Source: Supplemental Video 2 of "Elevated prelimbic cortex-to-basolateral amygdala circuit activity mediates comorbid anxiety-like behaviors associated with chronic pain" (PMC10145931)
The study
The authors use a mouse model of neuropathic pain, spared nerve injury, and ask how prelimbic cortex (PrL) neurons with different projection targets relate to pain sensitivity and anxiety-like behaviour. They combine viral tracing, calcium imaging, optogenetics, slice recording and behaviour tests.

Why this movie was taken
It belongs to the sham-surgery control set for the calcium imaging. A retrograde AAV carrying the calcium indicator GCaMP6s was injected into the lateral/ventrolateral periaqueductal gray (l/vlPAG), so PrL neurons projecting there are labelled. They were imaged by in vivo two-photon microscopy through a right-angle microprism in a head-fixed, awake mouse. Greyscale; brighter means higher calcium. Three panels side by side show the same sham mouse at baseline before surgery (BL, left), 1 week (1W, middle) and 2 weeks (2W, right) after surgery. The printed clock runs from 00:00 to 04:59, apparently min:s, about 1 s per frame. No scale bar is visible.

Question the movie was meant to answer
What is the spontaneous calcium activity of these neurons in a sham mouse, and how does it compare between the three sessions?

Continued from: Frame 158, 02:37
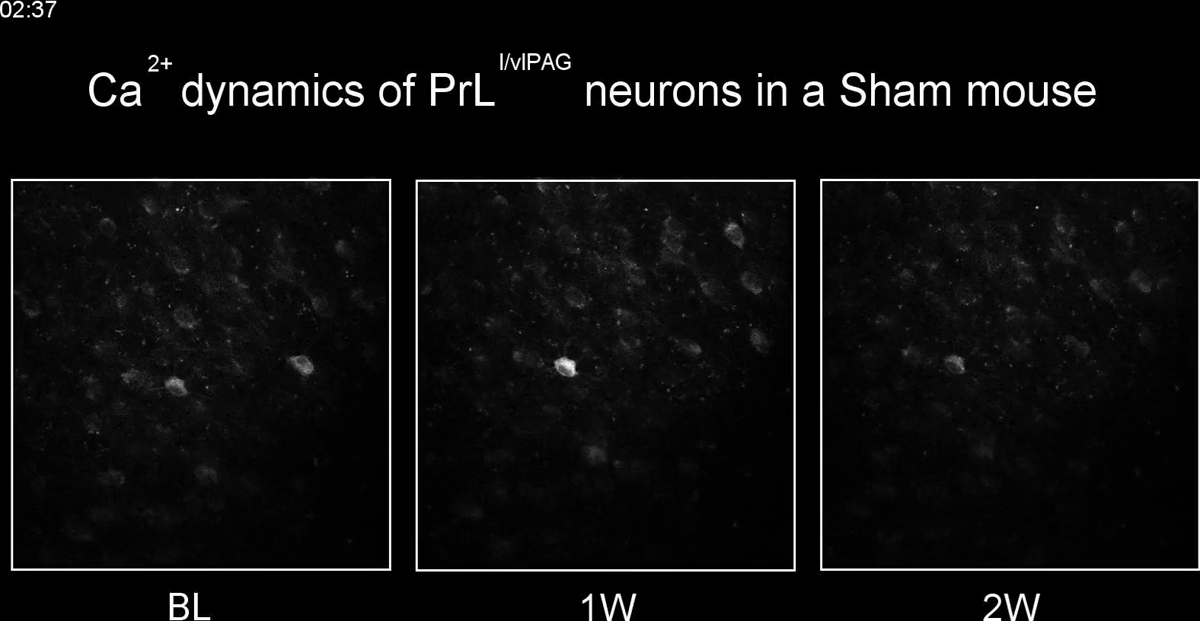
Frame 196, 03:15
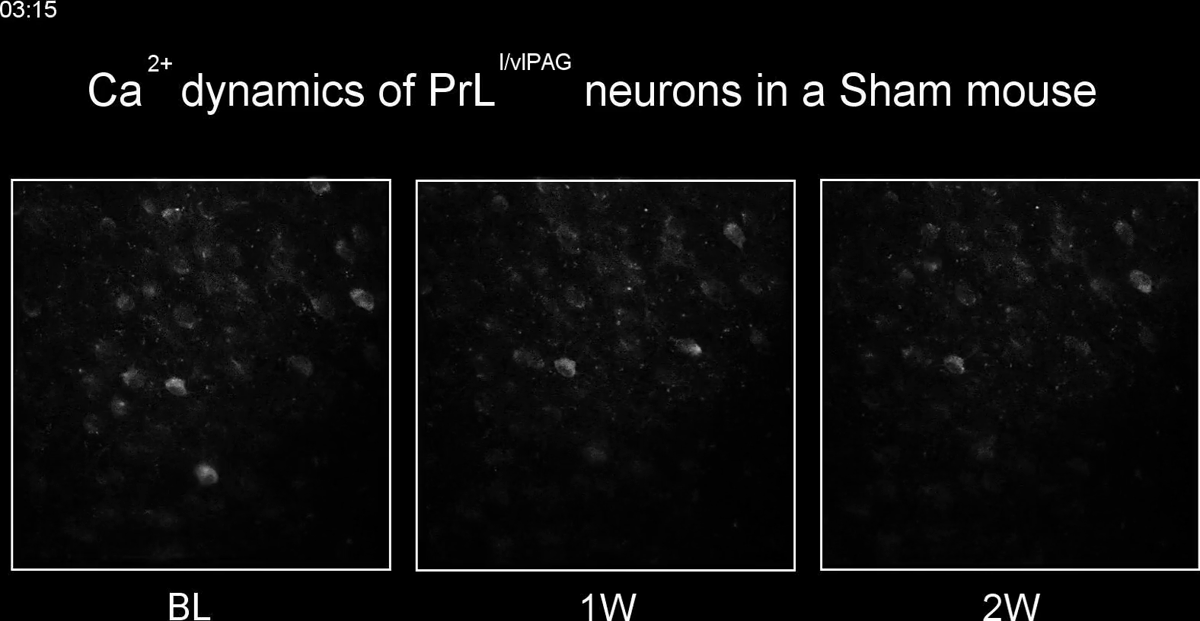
At 1W, the central PAG-projecting neuron fires its strongest burst of the recording so far. Its GCaMP6s signal triples within one clock second at 02:54 and lights a whole set of radiating dendrites, stays high through 02:56 and is near its earlier level by 02:57. In layer 5 cells of visual cortex, calcium signals reaching the distal dendrites go with high-frequency somatic spiking or strong tuft input (PMC6974354), so a high-frequency burst is likely here too. The surrounding somata do not join. The central cell rises again at 03:03 and the neuron below it fires a second later, with only a weak upper peripheral rise.

At BL, a large subset becomes active together after about half a minute of sparse firing. The lower peripheral soma leads at 03:13 with a small upper cell, the deeper neuron peaks at 03:14 with several upper and edge somata, and by 03:15 the group is already fading. The peripheral neuron bright at 02:37 stays dim, so shared input to a subset is likelier than a gain change. By 03:15 an outlying 1W soma lights up at that neuron's relative position, which supports the earlier guess that the cell was retained and merely quiet.

At 2W, most cells are silent, but the lower peripheral soma keeps firing brief, nearly solitary events at intervals of about four to eight seconds, among them 02:42, 02:46, 02:51, 02:55 and 03:03, and more weakly at 03:15. The lull is therefore a loss of recruitment rather than of all firing.

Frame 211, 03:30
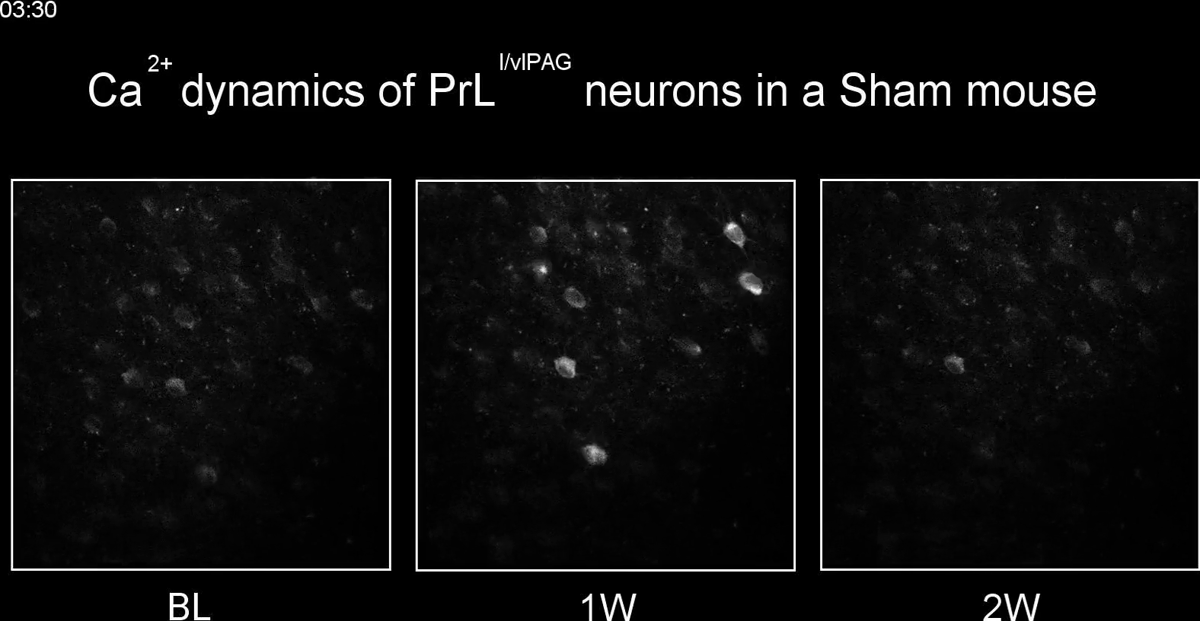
At 1W, a subset of PAG-projecting neurons becomes active together twice within about ten seconds. At 03:20 two peripheral somata and the neuron below the central cell brighten, and most of this signal is gone by 03:22. The central cell then peaks at 03:25 and again at 03:27, with a thin process lit, and the upper peripheral soma climbs to a peak at 03:28-03:29. By 03:30 both peripheral cells and the deeper neuron are bright together, joined by the ring-shaped soma above the central cell and smaller upper cells. Recurrence of the same core favours shared input, with the central cell partly following its own drive.

The deeper neuron and the lower peripheral soma match, by position, two cells co-active at BL at 03:14, so this pairing probably persists after sham surgery, though so few episodes could coincide by chance. At 2W a different pairing appears: the ring-shaped soma flares strongly for about a second at 03:21, as the central cell also peaks. The lower peripheral soma fires at 03:24 with only a weak rise in the deeper neuron, so that coupling is loose.

At BL, the central cell and the tapered neuron flare at 03:17, just as the earlier group fades, so activity passes to other cells. Single-cell rises follow, the largest in the central cell's neighbour at 03:25.

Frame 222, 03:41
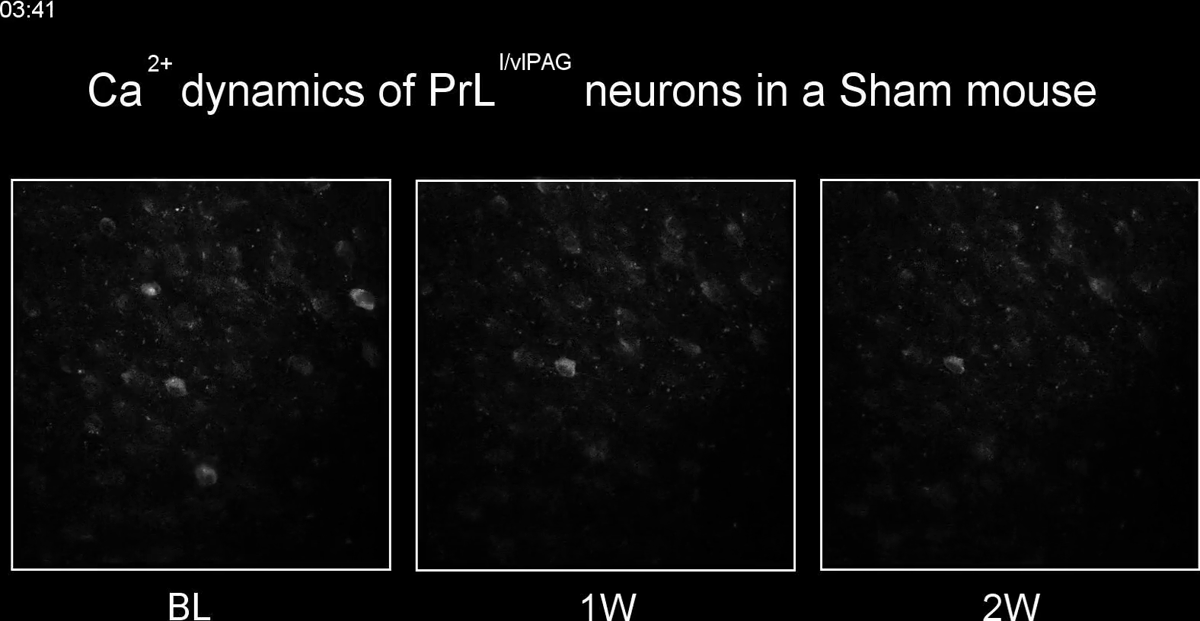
At BL, a subset of PAG-projecting neurons becomes active together, with much the same membership as the 1W group at 03:30. After a lull, the deeper neuron fires alone at 03:38 and is dim again by 03:40. At 03:41 it brightens once more, now together with the lower peripheral soma and a small upper cell, which both rise sharply within a second. All three hold the same positions relative to the central cell as members of the 1W group, so they are probably the same neurons. This strengthens the case for a loose ensemble with shared input that persists after sham surgery. The ring-shaped soma and the upper peripheral cell stay dim at BL, so recruitment is partial.

At 1W, the group disperses unevenly: the deeper and lower peripheral neurons are dim by 03:32, while the upper peripheral cell fades more slowly. The central cell then peaks almost alone at 03:34 and falls back by 03:36, again suggesting its own drive.

At 2W, the central cell brightens modestly around 03:36-03:37. The matching lower peripheral cell flares at 03:39 without the deeper neuron and is dim by 03:41, supporting loose coupling.

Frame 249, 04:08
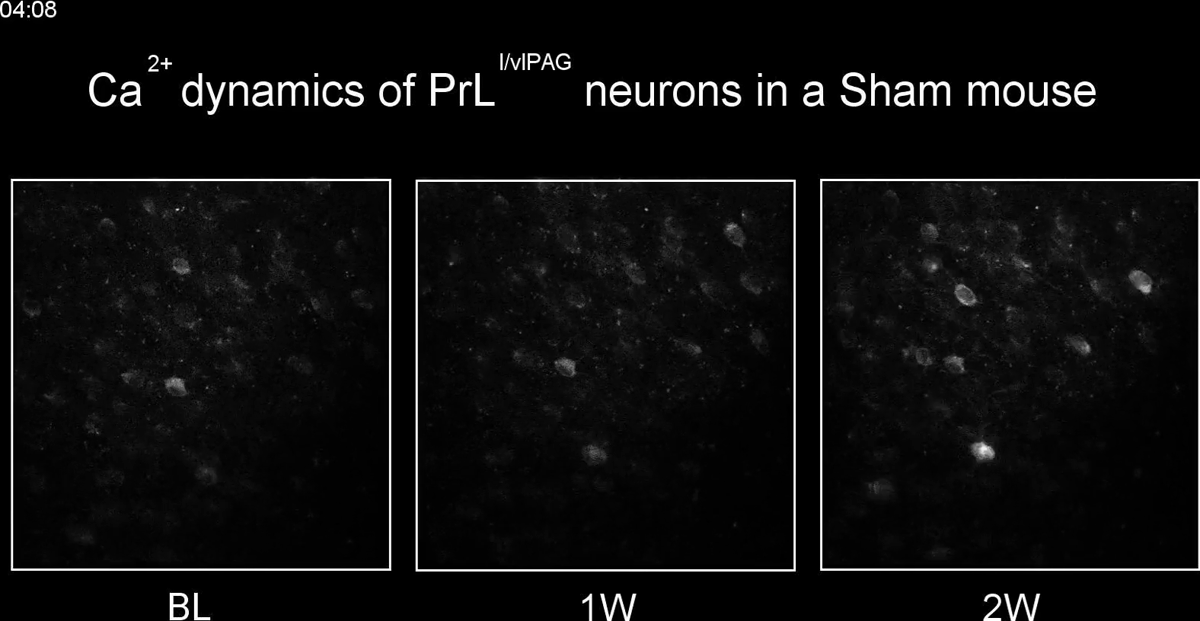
At 2W, a broad subset of PAG-projecting neurons becomes active together, and it includes the loose ensemble seen in the other sessions. From 04:06 to 04:08 the deeper neuron climbs from barely visible to the strongest GCaMP6s signal in view. The lower peripheral soma rises with it from the first second, and the small upper cell more gradually; by position these match the three cells co-active at BL at 03:41. The ring-shaped soma joins only at 04:08. The central cell does not brighten with them: it had peaked near 04:00, amid only weak rises elsewhere, which again suggests partly separate drive.

The same core is also recruited in the other sessions. At BL, the lower peripheral soma and the small upper cell flare together at 03:55 with another upper soma, while the deeper neuron rises only weakly. At 1W, the deeper neuron becomes strongly bright at 04:02, the lower peripheral soma and small upper cell follow at 04:03, and the deeper neuron fires again at 04:07. With the core recurring in all three sessions, shared input that persists after sham surgery becomes more likely, while the changing order and missing members keep the coupling loose.

Elsewhere, single somata flare at BL at 03:44 and at 1W at 03:53, and at BL the central cell and an upper soma are brighter by 04:08.

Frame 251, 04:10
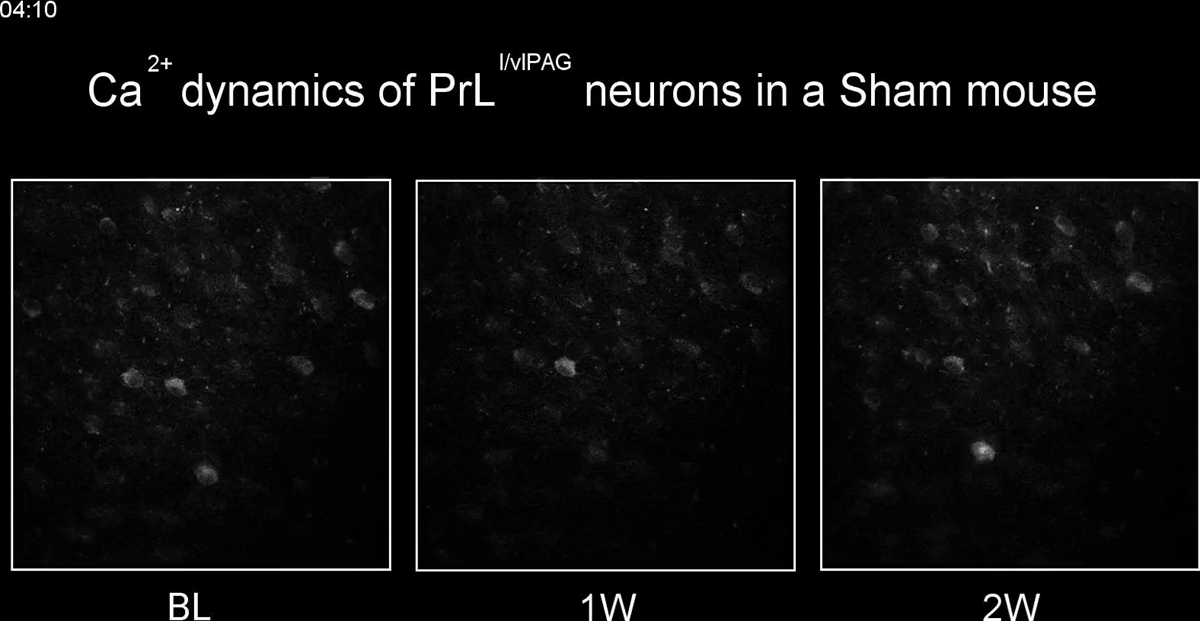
At BL, the loose ensemble of PAG-projecting neurons is recruited again, in staggered order. The lower peripheral soma and the small upper cell light up sharply together at 04:09 and are already declining at 04:10. The deeper neuron rises with them but holds its level at 04:10, while the central cell's neighbour is still climbing. The upper peripheral soma also appears weakly, whereas it stayed dim in the 03:41 episode. The recurring core with changing additional members supports shared input that each cell follows at its own threshold and timing.

At 2W, the broad group breaks up unevenly: the ring-shaped soma loses most of its GCaMP6s signal within a second and the lower peripheral soma dims, while the deeper neuron keeps about two thirds of its rise at 04:10, probably from a larger calcium load or continued spiking. New short processes appear among the upper cells, so a slight focal shift may have exaggerated the fastest losses. A further upper soma, lying between the ring-shaped soma and the upper peripheral one, rises weakly as the others fade.

At 1W, the upper peripheral and deeper neurons fade, leaving the central cell bright.

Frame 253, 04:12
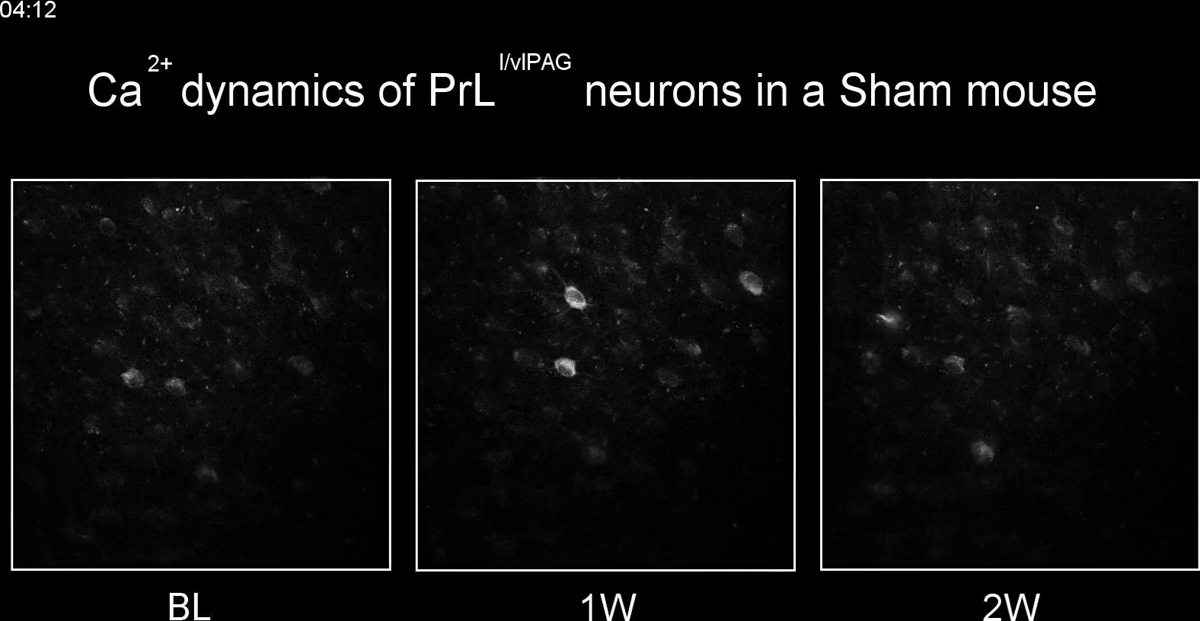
At 1W, a new subset of PAG-projecting neurons becomes active together within about a second. The ring-shaped soma above the central cell, near background through 04:11, is strongly bright at 04:12. GCaMP6s also lights thin processes leaving it, probably dendrites invaded by action potentials during a burst. The lower peripheral soma brightens with it, the central cell rises further, and two dimmer somata appear between them and the tissue edge. The deeper neuron barely changes, so this is only part of the recurring ensemble, which again fits shared input with loose coupling rather than a fixed group.

At BL, the recruited group disperses: both peripheral somata are faint by 04:11 and the deeper neuron sinks to a weak signal by 04:12, while the central cell's neighbour brightens modestly. At 2W, the deeper neuron also declines, but a tapered structure on the opposite side from the peripheral cells flares at 04:12, probably part of an active soma or process, with a weak soma nearby.

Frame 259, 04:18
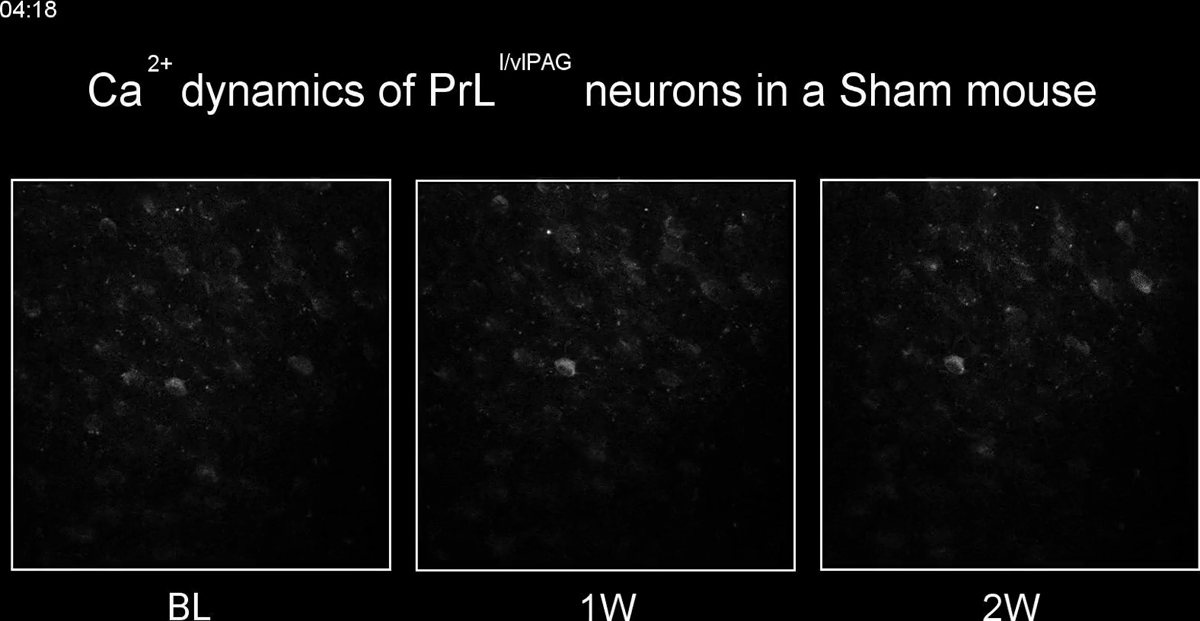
The PAG-projecting neurons return to sparse firing at 1W as the newly recruited subset switches off. The ring-shaped soma and the lower peripheral soma both lose much of their GCaMP6s signal by 04:13 and are close to background by 04:14. This stepwise fall over about two seconds fits calcium clearance after a burst that was not renewed, and their parallel decline suggests that a shared input ended. The central cell stays bright and only dims somewhat by 04:18, as expected from its higher resting signal and partly separate drive.

At 2W, the tapered structure fades by 04:14 and the deeper neuron sinks gradually to a weak signal. The upper soma lying between the ring-shaped and the upper peripheral cell then rises briefly at 04:16, and the lower peripheral soma brightens by 04:18 without the deeper neuron, more evidence that coupling in this ensemble is loose.

At BL, the central cell's neighbour fades, and the upper peripheral soma rises modestly at 04:17. All three sessions thus pass through a lull with isolated events.

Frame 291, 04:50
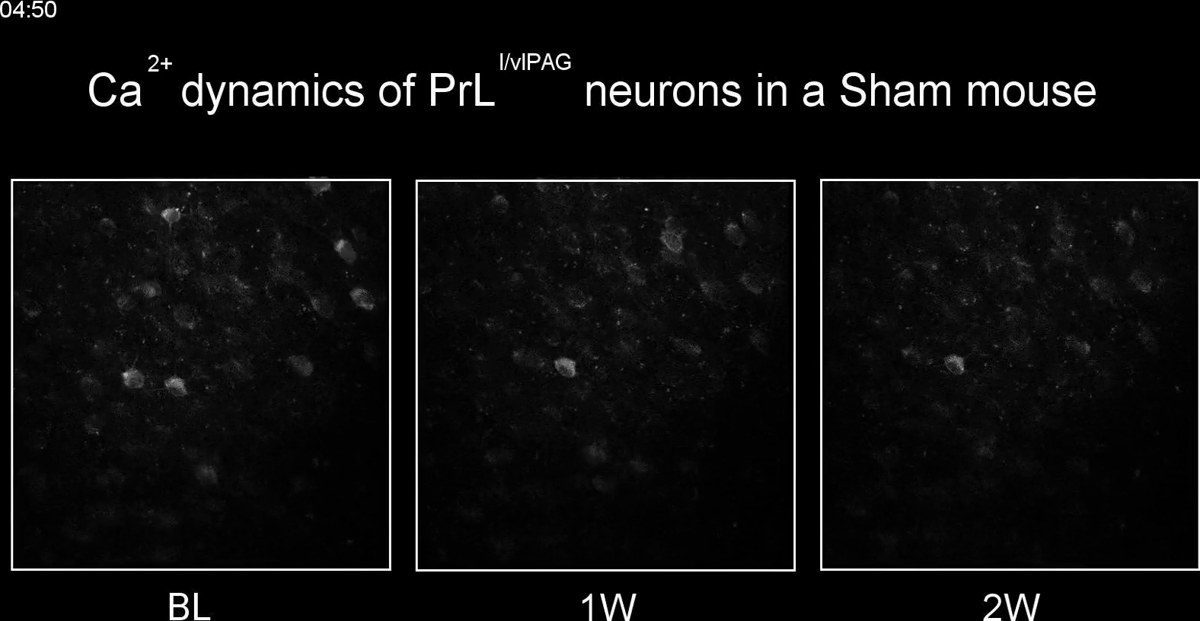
At BL, the PAG-projecting neurons alternate between separate firing of the central cell and recruitment of the loose ensemble. The central cell bursts at 04:19 with a process lit, joined briefly by the deeper neuron. At 04:28-04:29 the central cell's neighbour and the ring-shaped soma brighten first, then the lower peripheral soma and the small upper cell a second later; most of this signal has fallen by 04:34. At 04:50, within a second, both peripheral somata become strongly bright with the central cell's neighbour and an upper soma, whose thin process is probably a dendrite carrying burst-evoked calcium. The ring-shaped soma and the deeper neuron have not joined at this point. Fine puncta hold steady, arguing against a field-wide gain change, so shared input with changing membership remains the likely cause.

At 1W, the deeper neuron and upper peripheral soma fire at 04:21-04:22. The central cell reaches its strongest GCaMP6s signal of this interval at 04:26, with a process lit and the peripheral pair and deeper neuron also raised, so its drive is not always separate. It rises again, nearly alone, at 04:44-04:45 and is dimmer by 04:50 as a different upper soma brightens. At 2W, the lower peripheral soma fires with the small upper cell at 04:19, 04:23 and 04:45, while the deeper neuron rises only weakly; the ring-shaped soma flares alone at 04:25.

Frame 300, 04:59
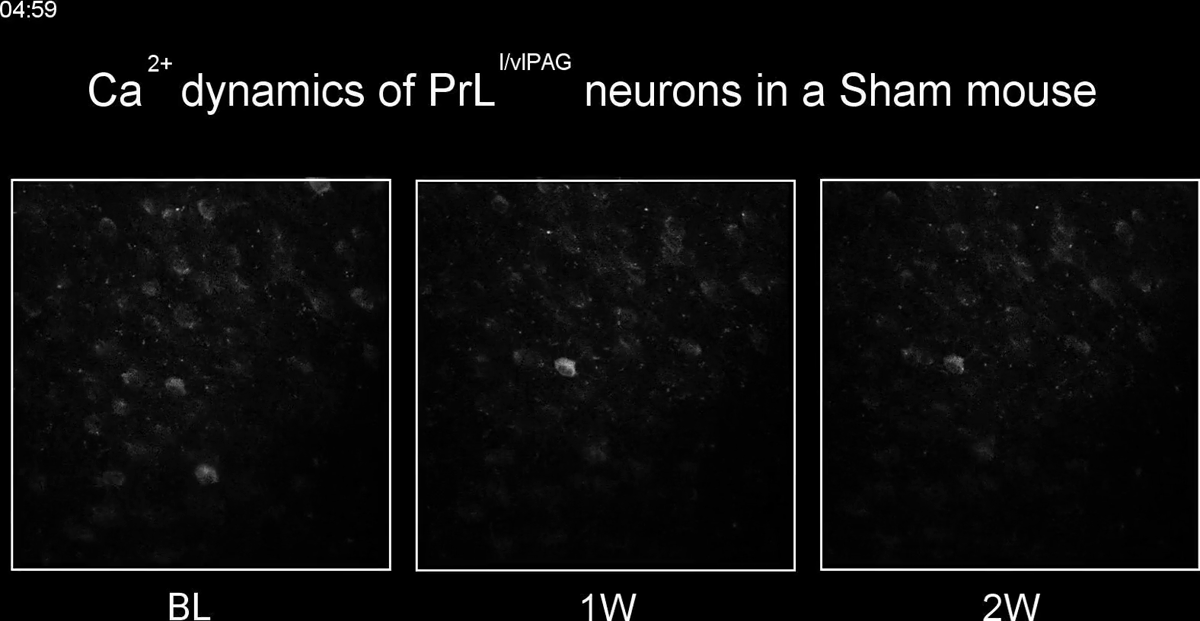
At BL, recruitment of PAG-projecting neurons spreads rather than ending at 04:50. The upper peripheral soma fades first, but at 04:51 the lower peripheral soma and the small upper cell reach their peak as the deeper neuron rises; it is brightest at 04:52, together with a soma at the upper edge. The core of the ensemble is therefore active together again, with the deeper neuron entering about a second later. Its GCaMP6s signal then stays high through 04:59, longer than clearance after one burst would usually take, so spiking probably continued. Around 04:56 a different upper neuron flares with a thin process, probably a dendrite, amid modest rises in many other cells, making these last ten seconds the longest broadly active spell at BL.

At 1W, the central cell peaks around 04:53 and stays bright as the upper soma fades. At 2W, the central cell rises briefly at 04:52 amid little else.

The recording ends with BL most active, though the lead has changed repeatedly. In this sham mouse, sparse firing and loose co-activation persist across sessions. Event numbers are nearly equal at BL and 1W (about 210 and 200 from 00:36 onward) and about a quarter lower at 2W (about 155). One recording per session cannot separate a real fall from differences in depth, indicator level or the animal's state.

